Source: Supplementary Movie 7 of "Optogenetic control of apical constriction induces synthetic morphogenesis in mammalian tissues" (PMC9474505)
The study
The authors built OptoShroom3, a two-part, light-controlled version of Shroom3, a regulator of apical constriction. Blue light makes the two parts bind. They test what switching it on does to cells, epithelial sheets and organoids.

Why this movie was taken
To follow an MDCK (dog kidney epithelial) colony stably expressing OptoShroom3, together with the gel under it, during and after stimulation. The colony was grown as a flat sheet on a thick matrigel bed treated with acetic acid. Green is GFP-NShroom3-iLID, one of the two OptoShroom3 parts; white is infra-red fluorescent 0.2 µm beads mixed into the matrigel. Confocal imaging at 37 °C. The large upper panel appears to be a view from above and the lower strip a side (x-z) section; the panels themselves are not labelled. A clock in hours and a stimulation label are printed; stimulation (488 nm) ends at 24 h and the last frame is 36 h. Scale bar 50 µm. The file opens with a title card.

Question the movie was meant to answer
How do the shape of the colony and the gel beneath it behave during stimulation and after it ends?

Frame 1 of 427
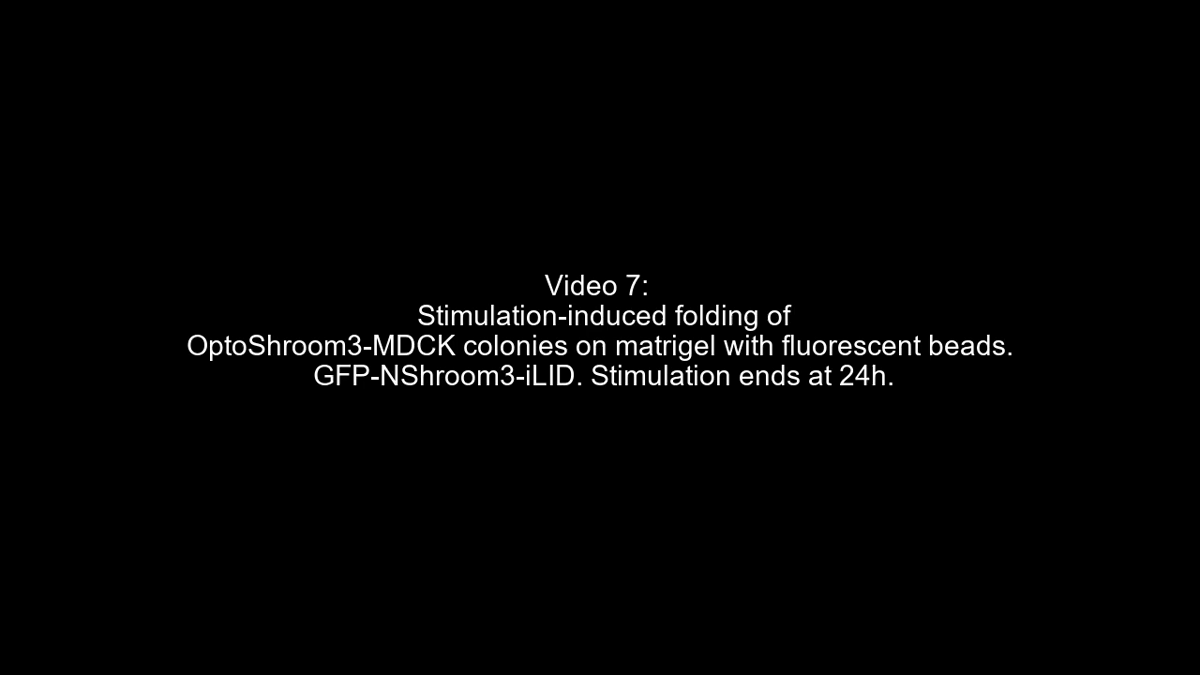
The system is an MDCK epithelial sheet bonded to a deformable gel, and the experiment asks whether tension switched on at the cells' apical side can fold both. MDCK cells are polarised: a belt of actin and myosin II rings each apex at the junctions that join neighbours, while integrins hold the basal side to matrix, here laminin-rich matrigel. From other work, Shroom3 binds apical actin through its N-terminal part and recruits ROCK through its C-terminal part; ROCK then activates myosin II, and the apex tightens. OptoShroom3 splits these two jobs. Blue light makes iLID on the GFP-tagged N-terminal half bind its partner on the C-terminal half, which should bring ROCK to the apical junctions; in the dark iLID relaxes within minutes or less.

If apices shorten while bases stay attached, the sheet should curl apical side inward and pull the gel with it, which the beads would report. Ending stimulation at 24 h then tests whether the shape needs continuing contraction or has been fixed by remodelling of cells or matrix.

This frame is only the title card, which announces folding, so neither colony nor gel is visible and their starting state, described as a flat sheet, cannot yet be judged.

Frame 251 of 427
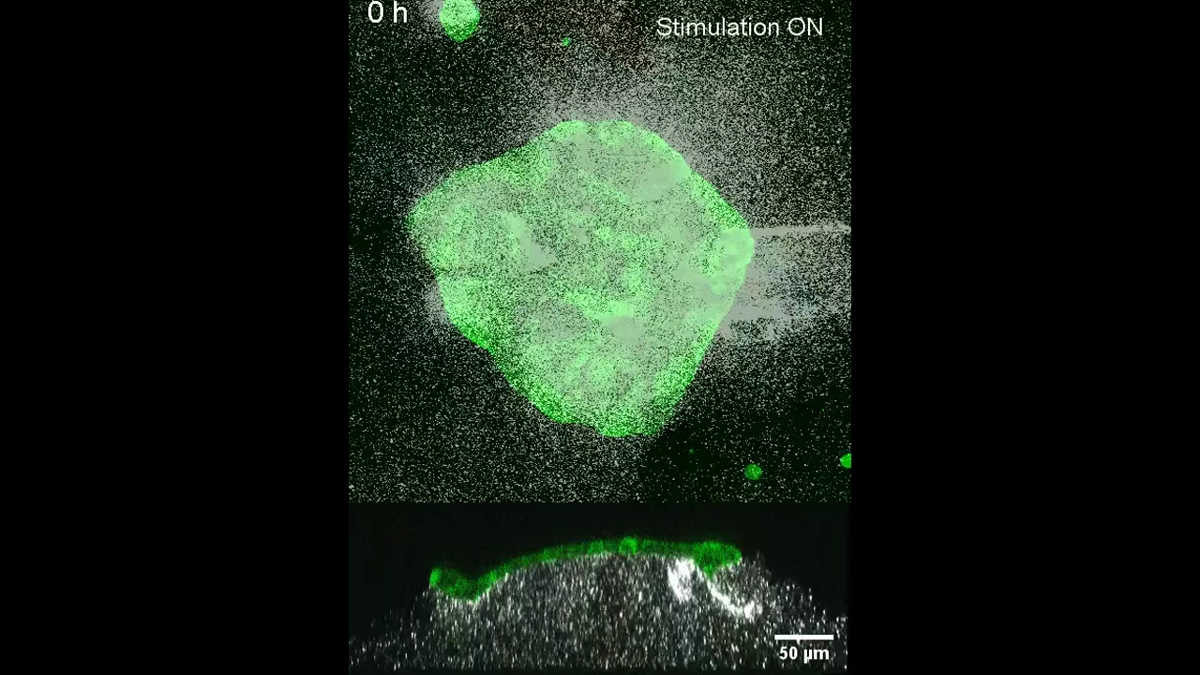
At the start of stimulation the colony is a continuous epithelium, one thin layer over most of its roughly 300 µm width, but it is not planar as the background suggested. In section it drapes over a broad mound of gel, apical side outward, the opposite of the curl that apical constriction should produce. Beads lie directly against its base, so the gel should report its bending.

One margin already dips into a groove with its rim turned up, and the opposite margin is thickened above bead-dense tracts. Cells at colony edges usually pull hardest on matrix, so earlier traction probably shaped and compacted this soft gel, although bead clumping or uneven gelling could also explain the tracts. Baseline contractility or some dark activity of OptoShroom3 is possible too. With the clock at 0 h, none of this curvature can be credited to hours of stimulation; it is the baseline. GFP-NShroom3-iLID marks the whole sheet, without resolving apical junctions at this scale.

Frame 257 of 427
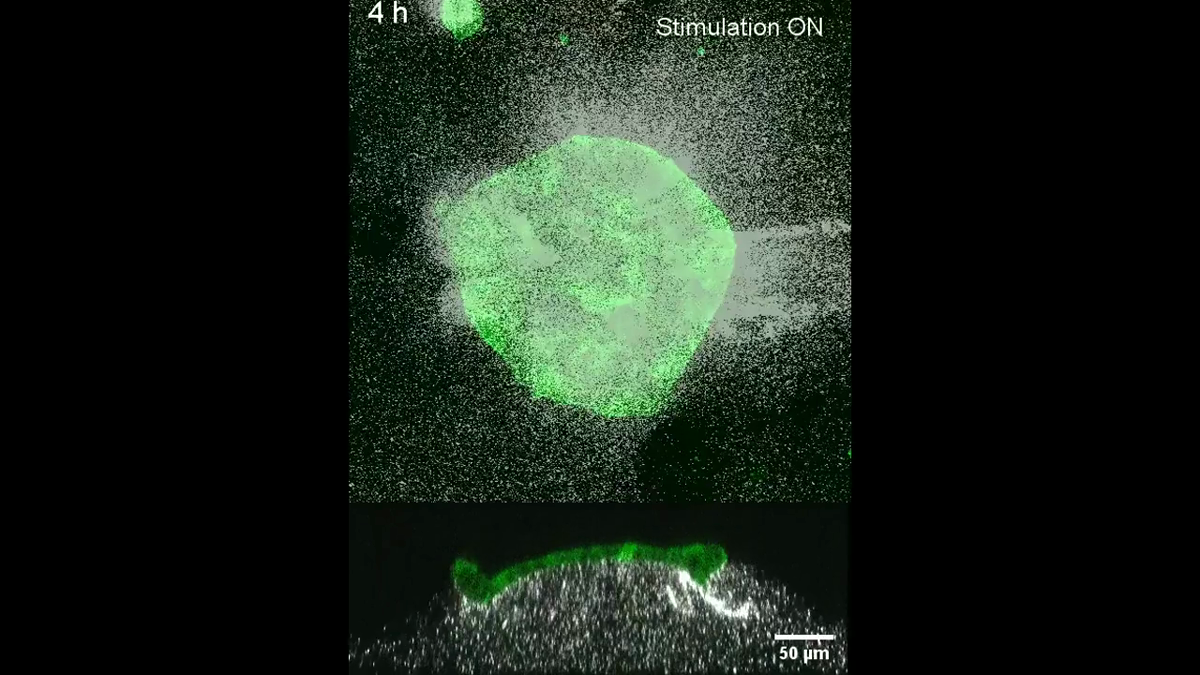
The epithelium is drawing inward and its grooved margin is curling apical side inward, the direction expected if OptoShroom3 is tightening apices. Over 4 h the colony narrows by about 11–14%, more in the first 2 h than in the second, and its irregular outline becomes rounder. In section the grooved rim rises and its groove sharpens, while the opposite rim thickens but rises only a few micrometres and the centre stays domed over the gel. A free edge has no outer neighbour to resist bending, so a margin probably yields first, while adhesion to the mound holds the middle.

The gel is moving too: the dense bead tract under the opposite margin shifts inward about 5 µm, roughly half as far as the cells above it, so contraction is only partly transmitted to matrix. A bead-rich fringe is left outside the grooved margin as it retreats, so cells there may be slipping or lifting off part of their substrate.

Light-triggered binding takes seconds, so these hours more likely reflect slow yielding of tissue and gel. Not all of the narrowing need be light-driven. The study's unstimulated control colony (Supplementary Movie 6) also loses about 10% of its projected area in its first 4 h, against some 18% here, but its rims do not lift.

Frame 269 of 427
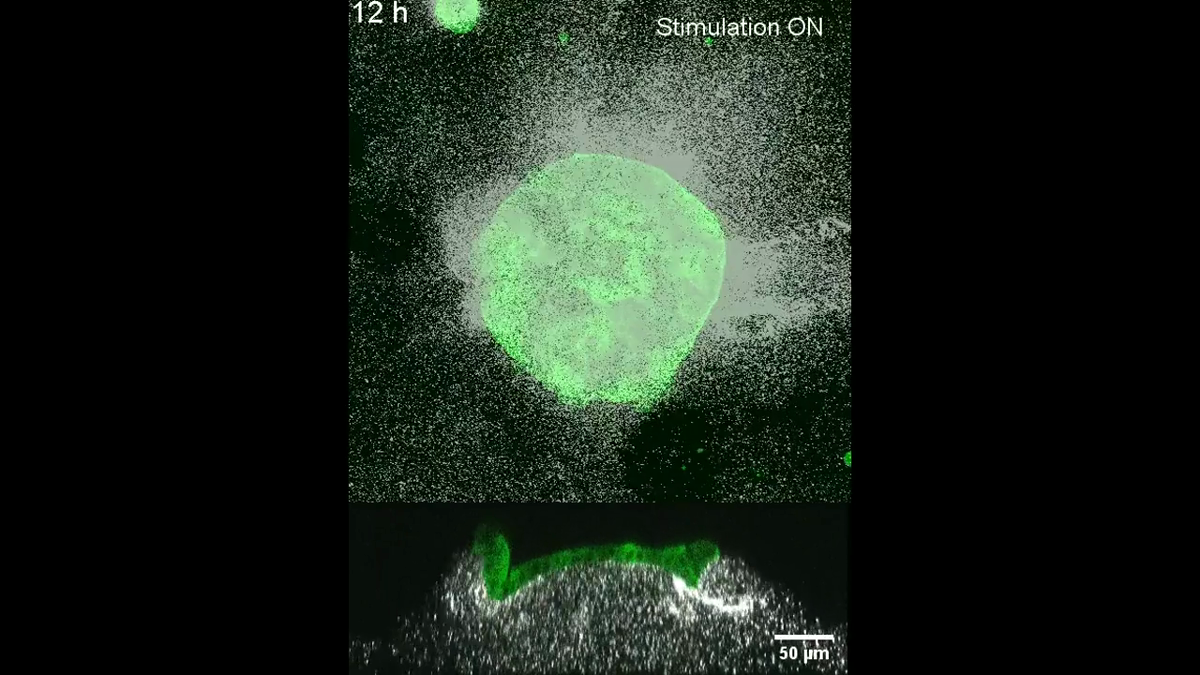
Sustained stimulation is turning the colony's margin from a curled rim into a standing fold, apical side inward, and the gel is rising with it. On the grooved side the rim climbs from about 40 to 65 µm, most abruptly between 8 and 10 h, soon after that edge loses most of its protruding corner. A corner still gripping the gel may have held the rim down until tension overcame it. The opposite rim barely rises and the centre stays domed, so folding is very uneven, probably because adhesion and gel stiffness differ locally.

Beads now climb along the outer, basal face of the tall rim, where the gel was low at 4 h. The bead fringe I took as possible slipping or detachment is therefore better read, at least here, as attached matrix hauled up and inward. The colony narrows another 8–15%, more slowly than before, which suggests growing resistance from gel or tissue, though weakening contractility could look the same. By these hours the unstimulated control of Supplementary Movie 6 has almost stopped shrinking and stays flat, so the continuing contraction and the fold are best attributed to stimulation.

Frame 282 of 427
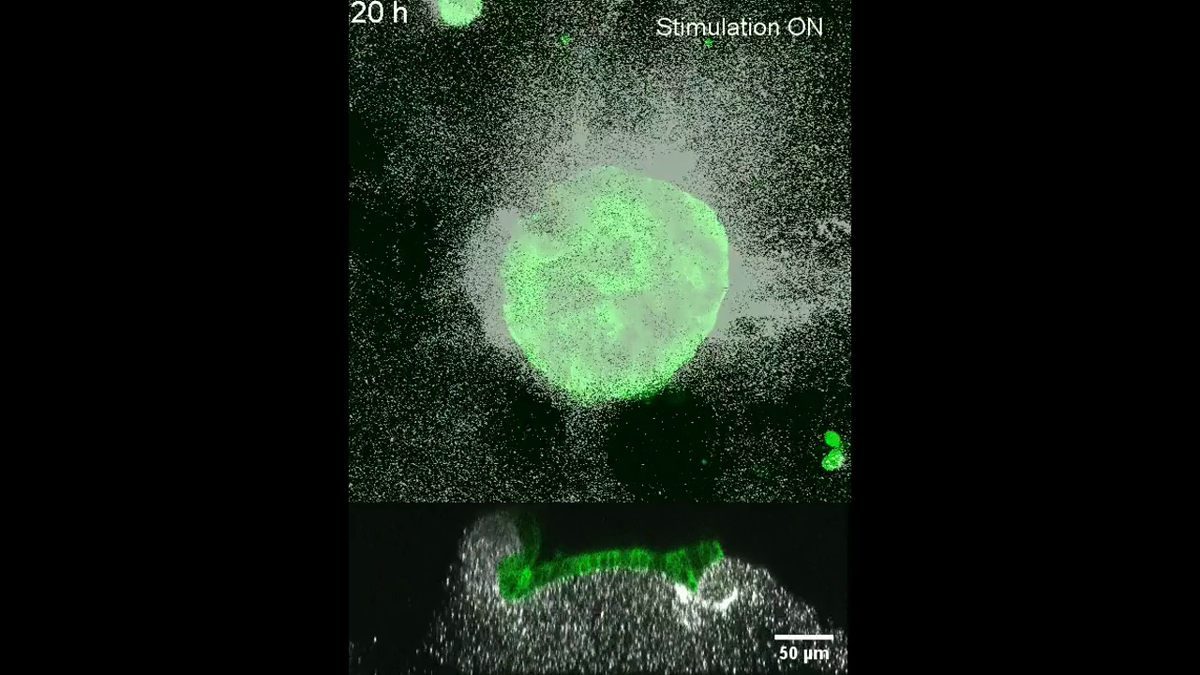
The colony is still contracting under stimulation and is now folding the gel along with itself. Behind the tall rim, matrix fills the basal side of the fold as a rounded lobe, about 50 µm wide and some 30 µm higher than before, while the rim shifts inward. At 16 h the sheet's free edge can be seen resting on top of this lobe, so the limb drapes over the matrix it has raised. Under the opposite margin the dense bead tract curls from a tail into a cup around a second lobe, although that rim hardly rises. Continued adhesion while the sheet shortens would roll matrix this way; inward compression could also make the gel buckle upward.

The colony narrows another 8–10%, mostly by retreat of the tall-fold margin, quickest around 16–18 h, so contractility has not run out. The central sheet flattens slightly and thickens from about 21 to 24 µm, with lateral borders now clear, as expected when columnar cells are packed into less area, though apical shortening itself is not resolved. The fold's tip dims, and beads directly above the thickened fold blur while those beside it stay sharp, so tissue below is probably scattering the light rather than the tip having lost its cells.

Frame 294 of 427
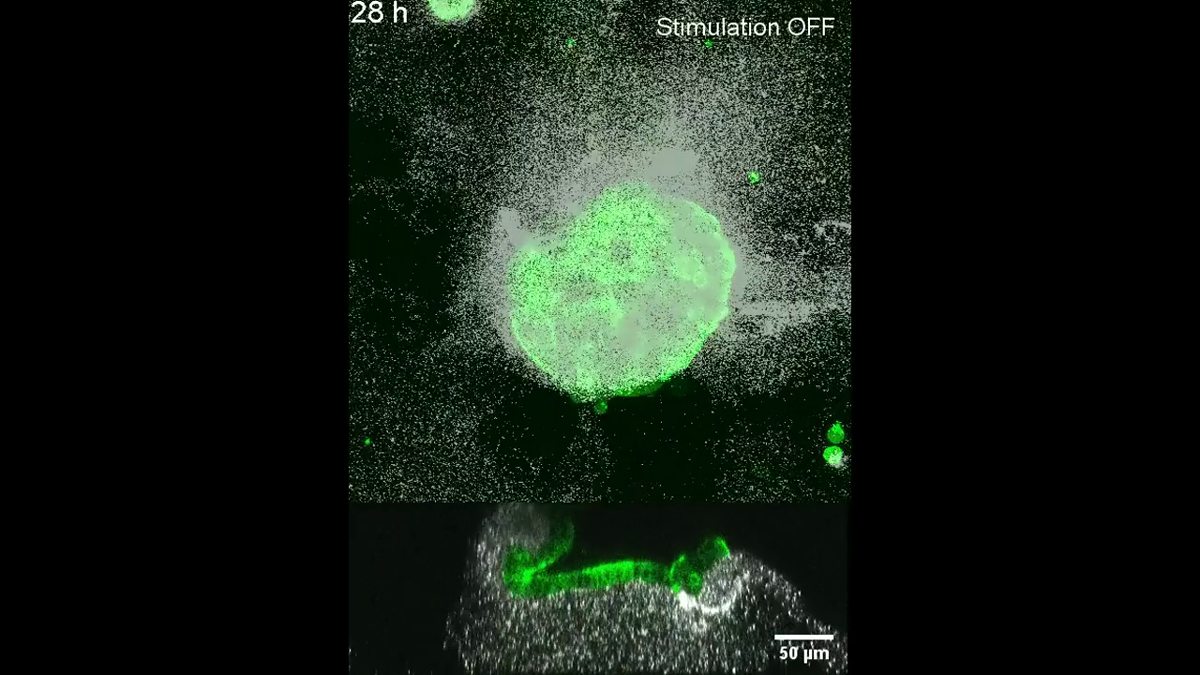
Four hours after stimulation ended, the epithelium has not unfolded, but its overall contraction has nearly stalled. Projected area fell about 6–9% from 20 to 24 h and only 1–2% from 24 to 28 h. The tall fold still bends the same way: its inner limb advances nearly 30 µm over the central apical surface from 20 h, more than half of that after 24 h. The central dome keeps flattening and the beaded lobes stay in place.

Since iLID relaxes within minutes or less, light-induced binding should have lapsed; in this study's flat monolayer, a stimulated apex reopens within roughly 10 min (Supplementary Movie 2). The stall is what lost light-driven tension predicts, although growing resistance could look the same. The fold is probably held by lasting gel deformation, rearranged junctions and adhesions, and the cells' own actomyosin. A sheet bent far enough may also keep folding without apical contraction, as Drosophila mesoderm does (PMC8896829). Brief reactivation by GFP imaging cannot be excluded, but the control colony of Supplementary Movie 6, also GFP-imaged, did not fold.

Between 24 and 26 h, the thickened opposite margin resolves into rounded bodies with bright outlines and darker centres, one where a compact bright spot was already present before light ended, and a small body bulges from another edge. Crowded cells may be rounding, swelling or being extruded, or small lumens may be opening; the section cannot separate these.

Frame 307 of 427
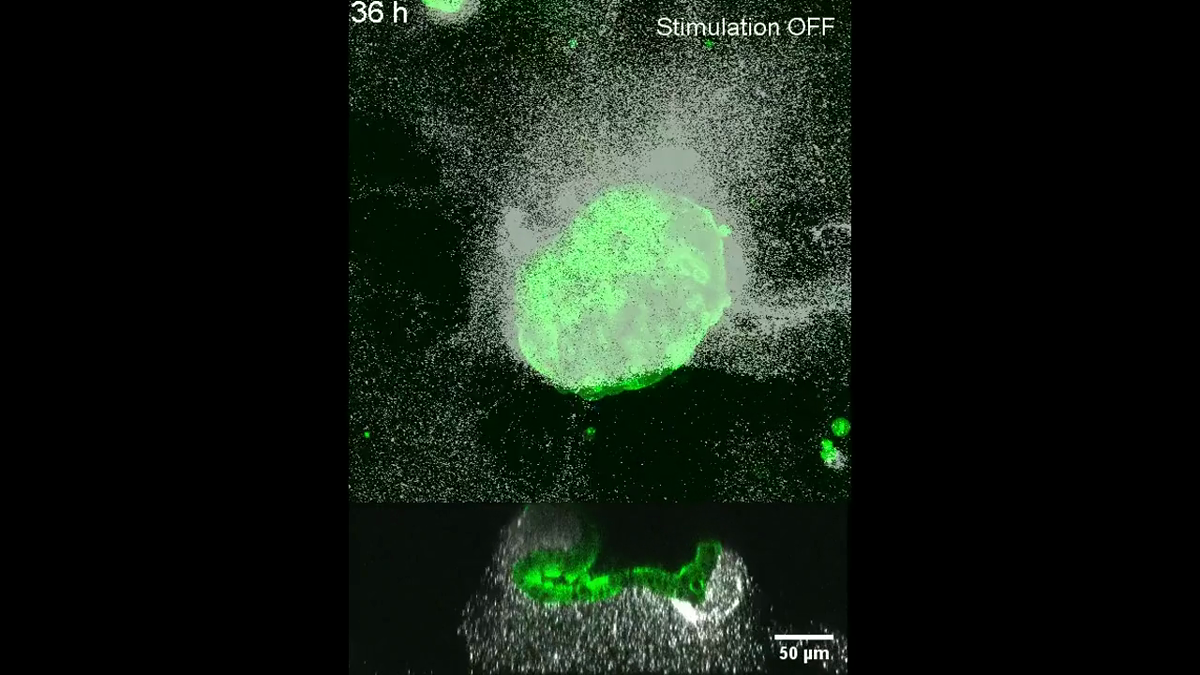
Twelve hours after stimulation ended, the epithelium is still folding, and the tall fold has nearly closed into a pocket, though its limb has almost stopped advancing since about 32 h. Its inner limb arches down over the central sheet, so the two apical surfaces face each other across a narrow, broken gap lined with strong GFP-NShroom3-iLID signal; the fold's crest lies above the imaged depth. That signal marks where the actin-binding half sits, not whether it is bound to its partner. The opposite margin now stands upright, and the gel shoulder beyond it draws in, mainly after 30 h, leaving a steep, rounded, bead-rich lobe.

In plan the colony narrows only about 6%, so bending now outpaces shrinkage. Without recoil, elastic energy from the gel cannot dominate; endogenous contractility and lasting matrix deformation probably do. MDCK sheets can fold from the periphery into lumens by themselves when gel also covers them (PMC4149355), so part of this closure may be their own behaviour, perhaps once the first fold has brought apical surfaces together.

A ringed body persists within the opposite margin for all 8 h, which favours a small lumen or retained rounded cell over extrusion there. The small body bulging from another edge separates between 34 and 36 h, probably a shed cell or fragment.

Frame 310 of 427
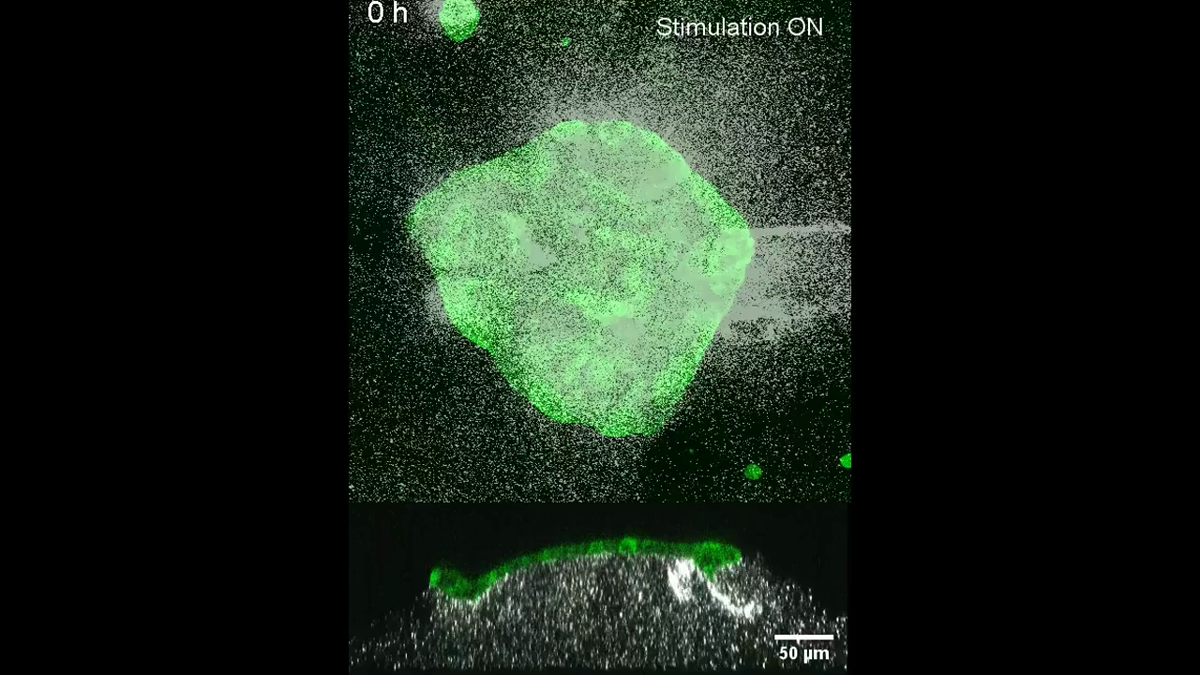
The epithelium has not unfolded: the clock returns to 0 h with stimulation on, and the same outline, rim groove and tail of dense beads reappear, so the movie is replaying the baseline. No recovery or second stimulation is shown.

The replay does allow a direct comparison across 36 h. The colony loses about 35–40% of its width, from roughly 300 to 185 µm, as a thin sheet domed over gel becomes a thicker one with a nearly closed pocket at one margin and an upright wall at the other. Along the section, however, its contour stays roughly the same length once the folded limb is counted. Much of the later narrowing therefore probably reflects tissue bent out of plane, so my emphasis on packing into less area was too strong. A thicker sheet of similar length suggests added cell volume, perhaps from divisions, though tissue entering the section could also contribute. The gel's central dome is reduced to a small crest and its margins are lobed.

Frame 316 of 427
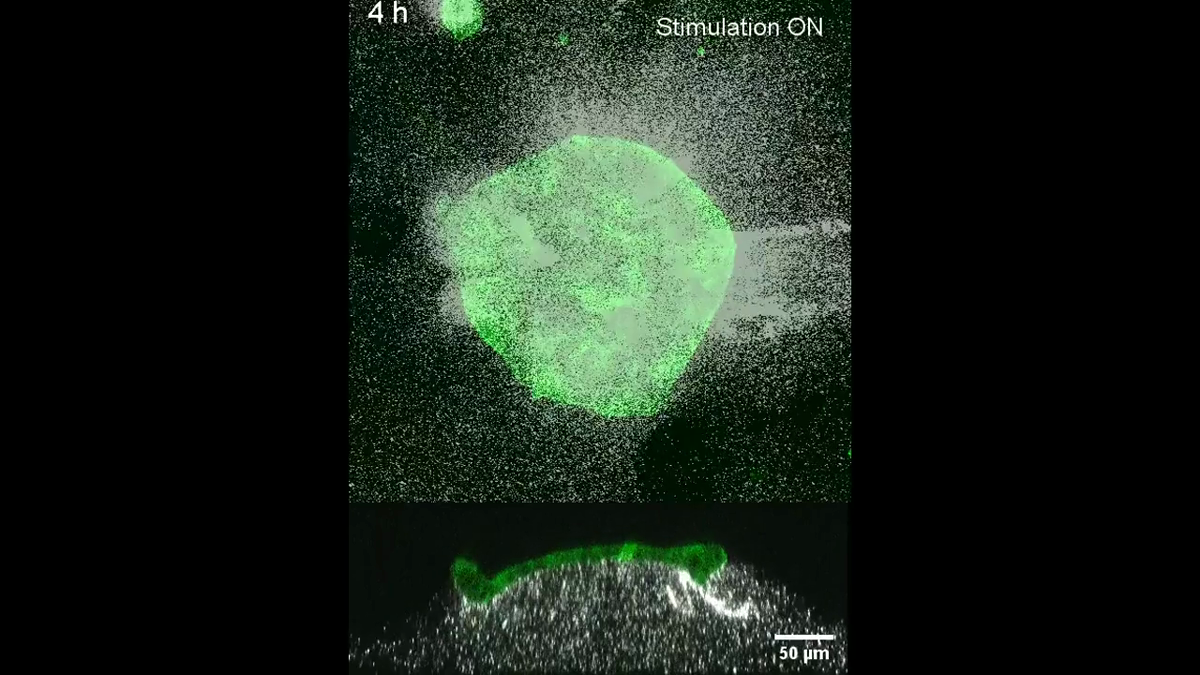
The clock shows this is still the replay of the first 4 h of stimulation, so the repeat adds no new evidence that the response is reproducible. It does show where the epithelium shortens. A bright patch of GFP-NShroom3-iLID in the central sheet stays in place while both margins draw toward it, so contraction pulls inward from both sides rather than shifting the whole colony. From that patch to the groove, and to the thick part of the opposite margin, the sheet shortens roughly 7–9%. The strip outside the groove loses about a quarter of its projected width as it tips upward. Early narrowing therefore probably combines modest shortening within the sheet with rotation of the rim.

The gel yields unevenly too: the tail of dense beads moves about 5 µm inward, roughly half as far as the margin above it, whereas the inner bead clump barely moves sideways. Cells at that margin are therefore probably sliding over, or shearing, the gel as well as dragging it, and matrix between tail and clump may be slightly compressed, although part of the clump fades and may have left the section.

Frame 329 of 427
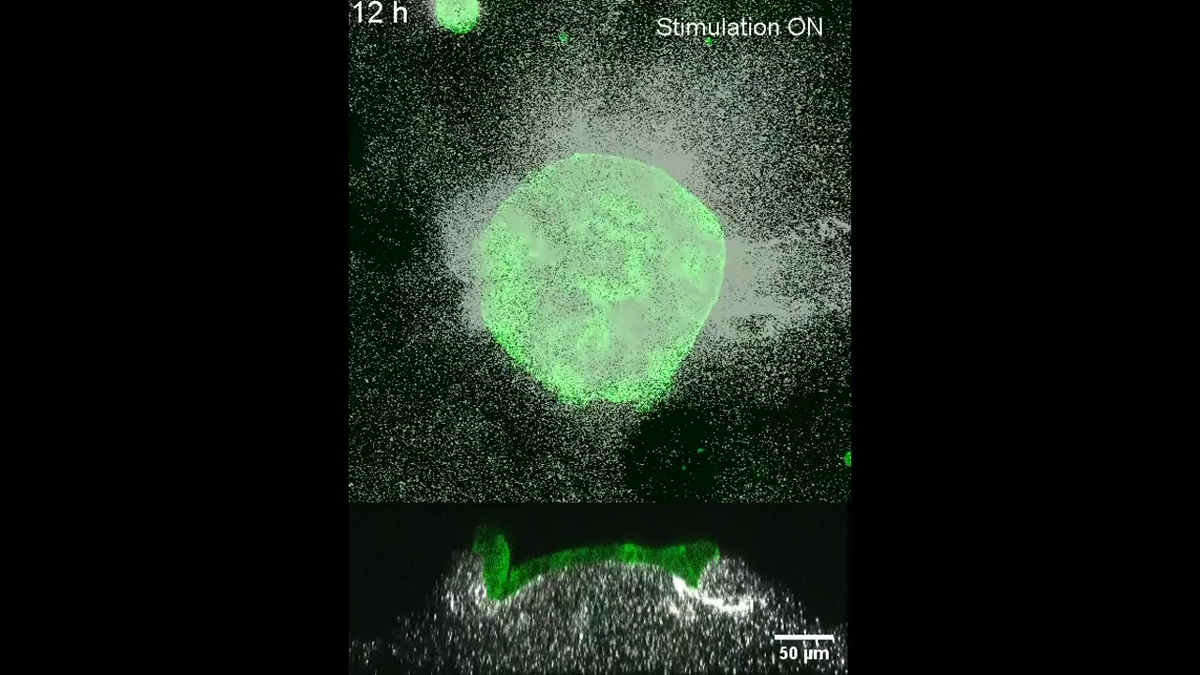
The clock and label show the same 4–12 h of stimulation again, so this is no independent repeat, but it helps show where the tall fold gets its tissue. Measured from the bright GFP-NShroom3-iLID patch in the central sheet, which stays put, the epithelium shortens about 10% toward the groove and slightly less toward the opposite margin. Most edge movement is again on the grooved side.

Rotation alone cannot explain the fold: its limb becomes about a third longer than the tilted strip at 4 h. Some cells may be passing from the central sheet through the groove into the limb, as a rolling hinge would allow, but cells were not tracked.

The fold's new tip is dim and appears between 8 and 10 h, as the last of the edge's protruding corner disappears from above. I suggested the corner had held the rim down; equally, the corner itself may have tipped upward into the section.

